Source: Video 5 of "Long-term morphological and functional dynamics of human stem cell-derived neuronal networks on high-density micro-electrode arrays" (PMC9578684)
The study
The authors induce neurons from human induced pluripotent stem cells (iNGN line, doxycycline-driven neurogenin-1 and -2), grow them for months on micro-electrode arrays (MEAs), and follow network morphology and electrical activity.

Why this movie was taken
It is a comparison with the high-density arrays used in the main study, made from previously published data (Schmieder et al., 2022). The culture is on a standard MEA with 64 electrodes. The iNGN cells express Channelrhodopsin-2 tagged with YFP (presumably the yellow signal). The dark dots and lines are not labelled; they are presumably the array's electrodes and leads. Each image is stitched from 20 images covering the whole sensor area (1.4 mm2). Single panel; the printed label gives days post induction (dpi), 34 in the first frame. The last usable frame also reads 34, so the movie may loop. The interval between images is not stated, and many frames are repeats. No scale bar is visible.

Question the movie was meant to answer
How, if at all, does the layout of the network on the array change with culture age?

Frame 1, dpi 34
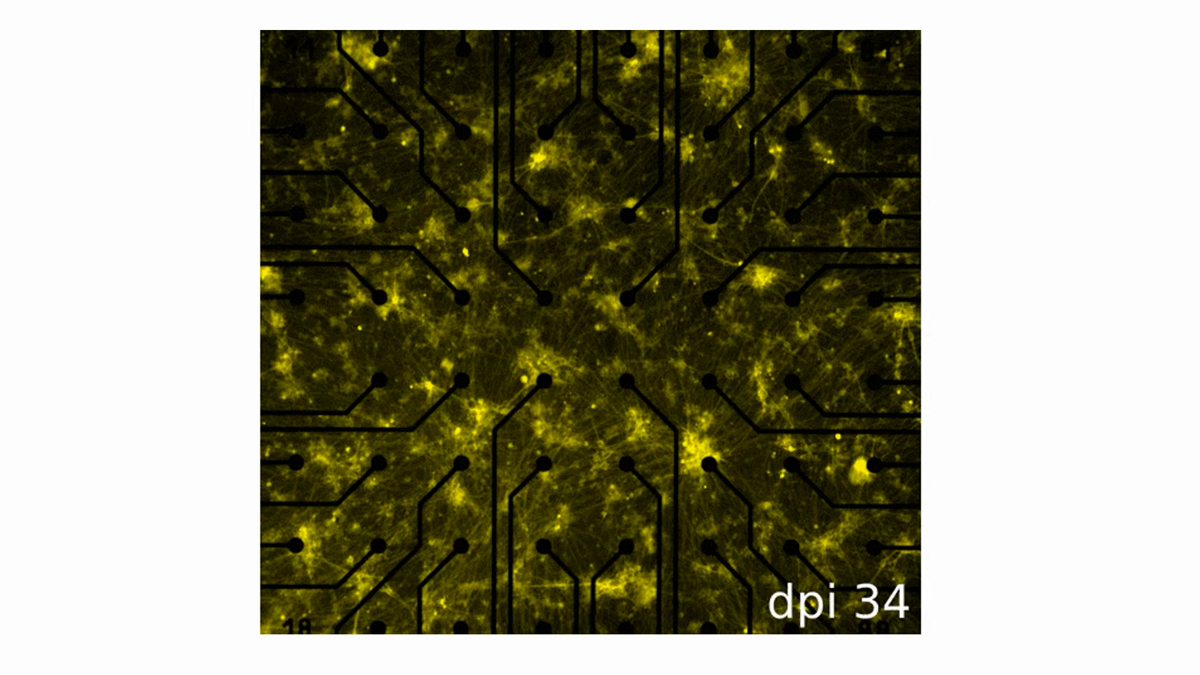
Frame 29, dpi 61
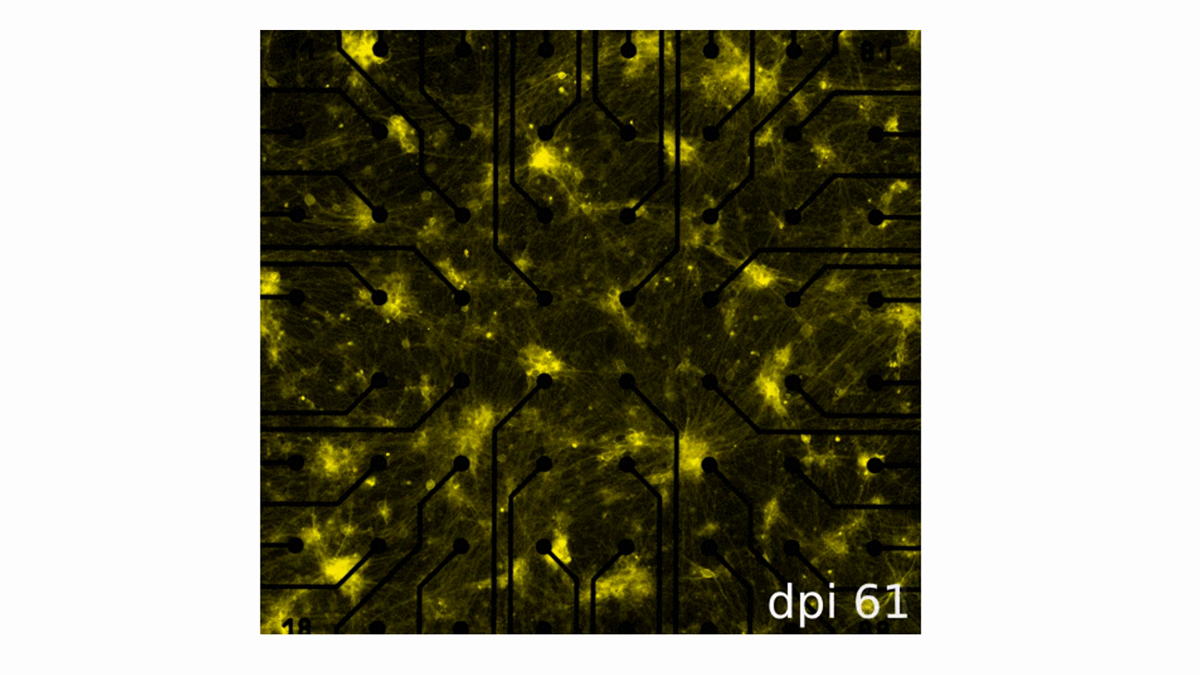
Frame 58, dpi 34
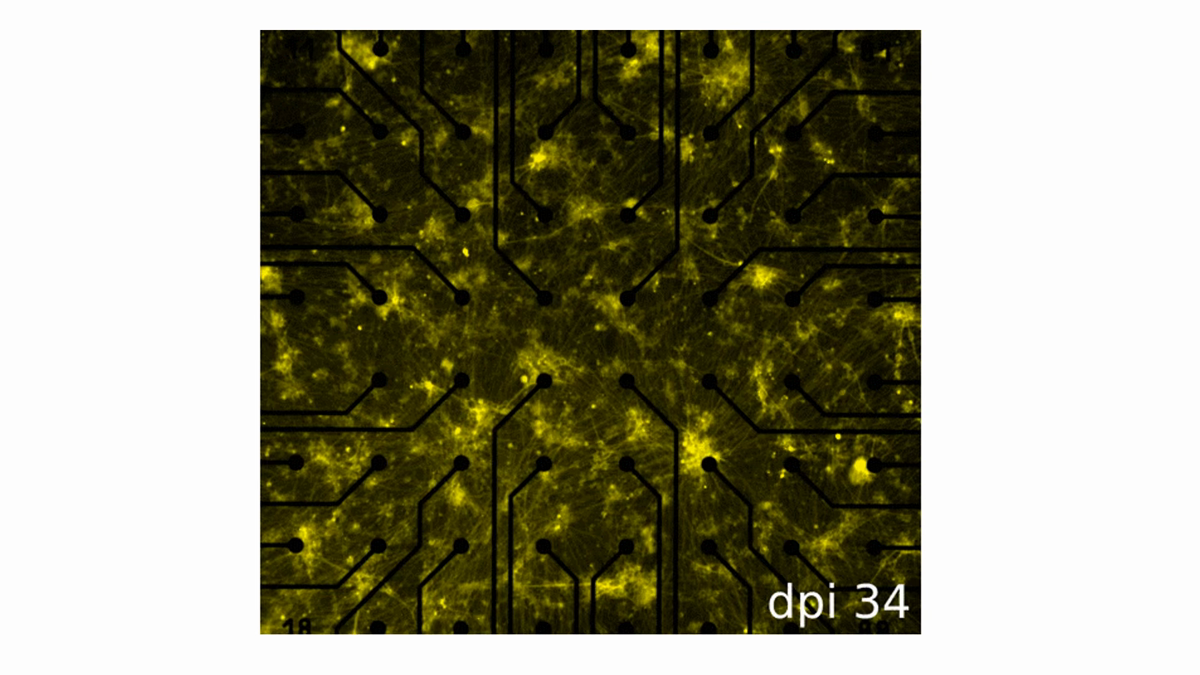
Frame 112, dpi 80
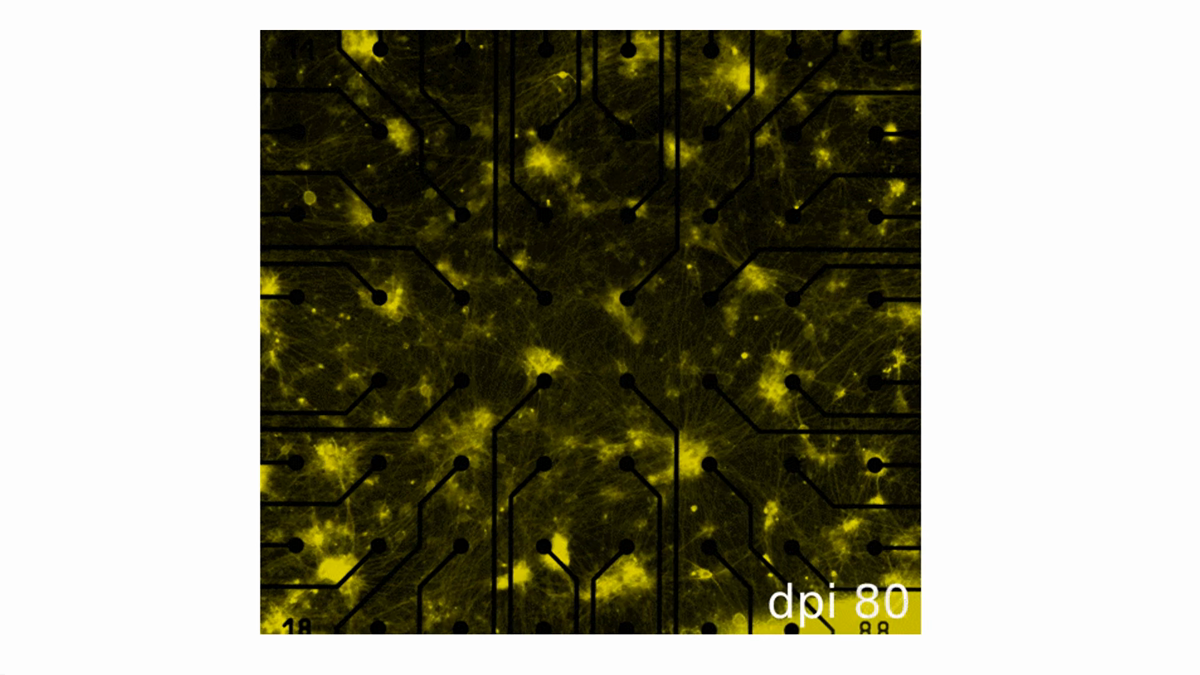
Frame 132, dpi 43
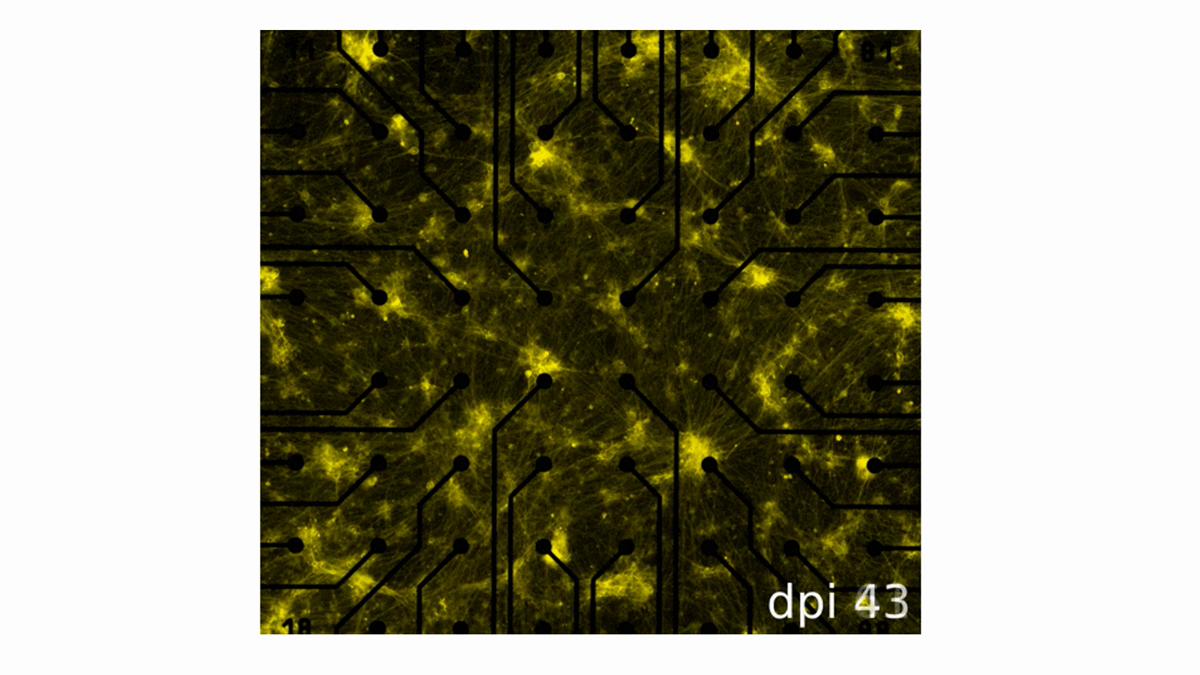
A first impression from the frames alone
Two neuronal patches apparently fuse near their midpoint after the link between them has strengthened. Seen: both patches are present at dpi 34 with only a faint link. By dpi 43 a bright curved bridge joins them, and by dpi 61 one dense cluster lies about midway between the two sites (notes: patches about 150 µm apart). The kymograph shows the bright band holding position from then on. Inference: mutual traction through a shared neurite bundle explains a midpoint better than one patch dying or dimming, which should leave the survivor where it was. Neurite tension dragging clusters together is known in rat cultures. A bridge that predicts a fusion at this late age in human iNGN neurons would be a useful, testable rule. It is a single event, and no single cells can be tracked.

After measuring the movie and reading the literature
Bridged neuron patches gather into one lasting clump
In one ageing dish of human neurons, a link between two patches thickens and a dense clump later sits near the link, but one patch survives beside it, and such gathering of neuron clusters is already known.

This is one event in one culture, and the pulling proposed to explain it was not tested. Two patches of human iNGN neurons become linked by a thick bridge, and a dense clump later lies near the link. But the two patches do not fuse into one: the upper-left patch is still present in all three later images.

The movie contains only five real images, at dpi 34, 43, 61, 72 and 80; the rest is cross-fade and looping. The bridge does come first, since the dpi 43 image itself shows it, but the decisive change falls in an 18-day gap. At dpi 43 the bridge carries its own node. By dpi 61 that node and the bright core of the lower-right patch are gone, and a brighter mass lies about halfway between them. A black lead obscures whether the lower-right skirt is separate. Local signal rises by 16% rather than falls, which argues against a dying patch, though display scaling is unknown.

Condensation along the bundle is the best inference, at about 60%. Pulling, migration along the bundle and local growth cannot be told apart at this sampling. Astrocytes sat on a separate coverslip, so pulling by them is less likely.

Merging recurs in Video 1, where a pair and a trio each become one cluster between dpi 36 and 42. These do not confirm that a strong bridge comes first: their bridge scores before merging were ordinary, at the 50th to 78th percentile.

Does a strong bridge predict fusion? The evidence is mixed. Rank correlations are weak in the main movie and absent in Video 1. A stricter count gave new middle masses in 5 of 17 strongly bridged pairs and 1 of 68 others in the main movie, and smaller excesses in all four Video 1 intervals. But these five pairs and the sixth share four masses, a bright bridge favours the score, and the excess is not significant when each cluster is used once. The rule is open, neither shown nor excluded.

The source paper already reports clusters joined by bundles that merge, with mechanical interaction; its supplementary tracks converge on clusters. Rat work proposes mutual traction through thickening bundles, and locust work models tension. What remains is one late human example with a node on the bridge and one patch left behind: a new case of a known kind.

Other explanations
1. Soma migration along the bundle without mutual pulling (about 22%). For: a node already sits on the bridge at dpi 43; upper-left patch stays. Overlaps with traction and cannot be separated here.
2. Growth in place from nearby cells, brighter ChR2-YFP, or three-dimensional rounding (about 13%). For: signal rises through dpi 72; small foci nearby. Against: bridge node and lower-right core vanish as the mass appears.
3. Death or dimming with an unrelated new cluster (about 4%). Against: local signal rises; upper-left patch persists.
4. Display, cross-fade or drift artefact (about 1%). Intermediate frames are artefact, but the real images show the change.
Astrocyte pulling is less likely because astrocytes were on a separate, spaced coverslip. Residual dividing cells were not tested.

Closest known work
Nearest: PMC3222678 (opened, passages). Rat hippocampal clusters merge; bundle thickening and soma migration are correlated; traction that two clusters exert on each other through bundles is proposed to drag neighbours together. Differs: rat, up to 12 DIV, patterned substrate. Left as new: one late human example (between dpi 43 and 61) with a node on the bridge and one patch left behind.
PMC3904852 (opened, passages): locust neurons; neurite tension drives clustering and thick bundles; force model. Differs: insect, early.
PMC6783273 (opened, passages): rat clustering by activity-dependent migration, ceasing about 10-15 DIV.
PMC9578684 (source, opened): human iNGN clusters joined by bundles merge over months.
PMC9008225 (opened, passages): the original culture.
PMC2717249 (neurite tension): could not be opened.

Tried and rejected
Box centroid as proof of redistribution: rejected, since it sits near the box centre at low threshold. Bridge strength as predictor: rank tests negative, stricter counts favourable, independent-pair shuffles not significant; left open. Earlier looser counts (main movie 2/23 vs 5/88; Video 1 15/33 vs 40/128, 14/30 vs 39/120, 16/30 vs 47/120, 6/12 vs 15/47) are superseded by a check. From dpi 34 to 61 in the main movie the bridge correlation was 0.15, p 0.11, counts 5/24 vs 11/95. Video 1 repeats as bridge-first cases: rejected, named pair A had a bridge at the 9th percentile at dpi 28 and 65th at dpi 36. Video 1 image offsets of up to about 5 px between days do not account for two clusters becoming one. Other main-movie sites viewed: near (300,520) a patch gains mass without a clear bridged partner; near (540,410) no fusion is evident. Six literature queries on clustering or tension found no direct match for late human fusion.

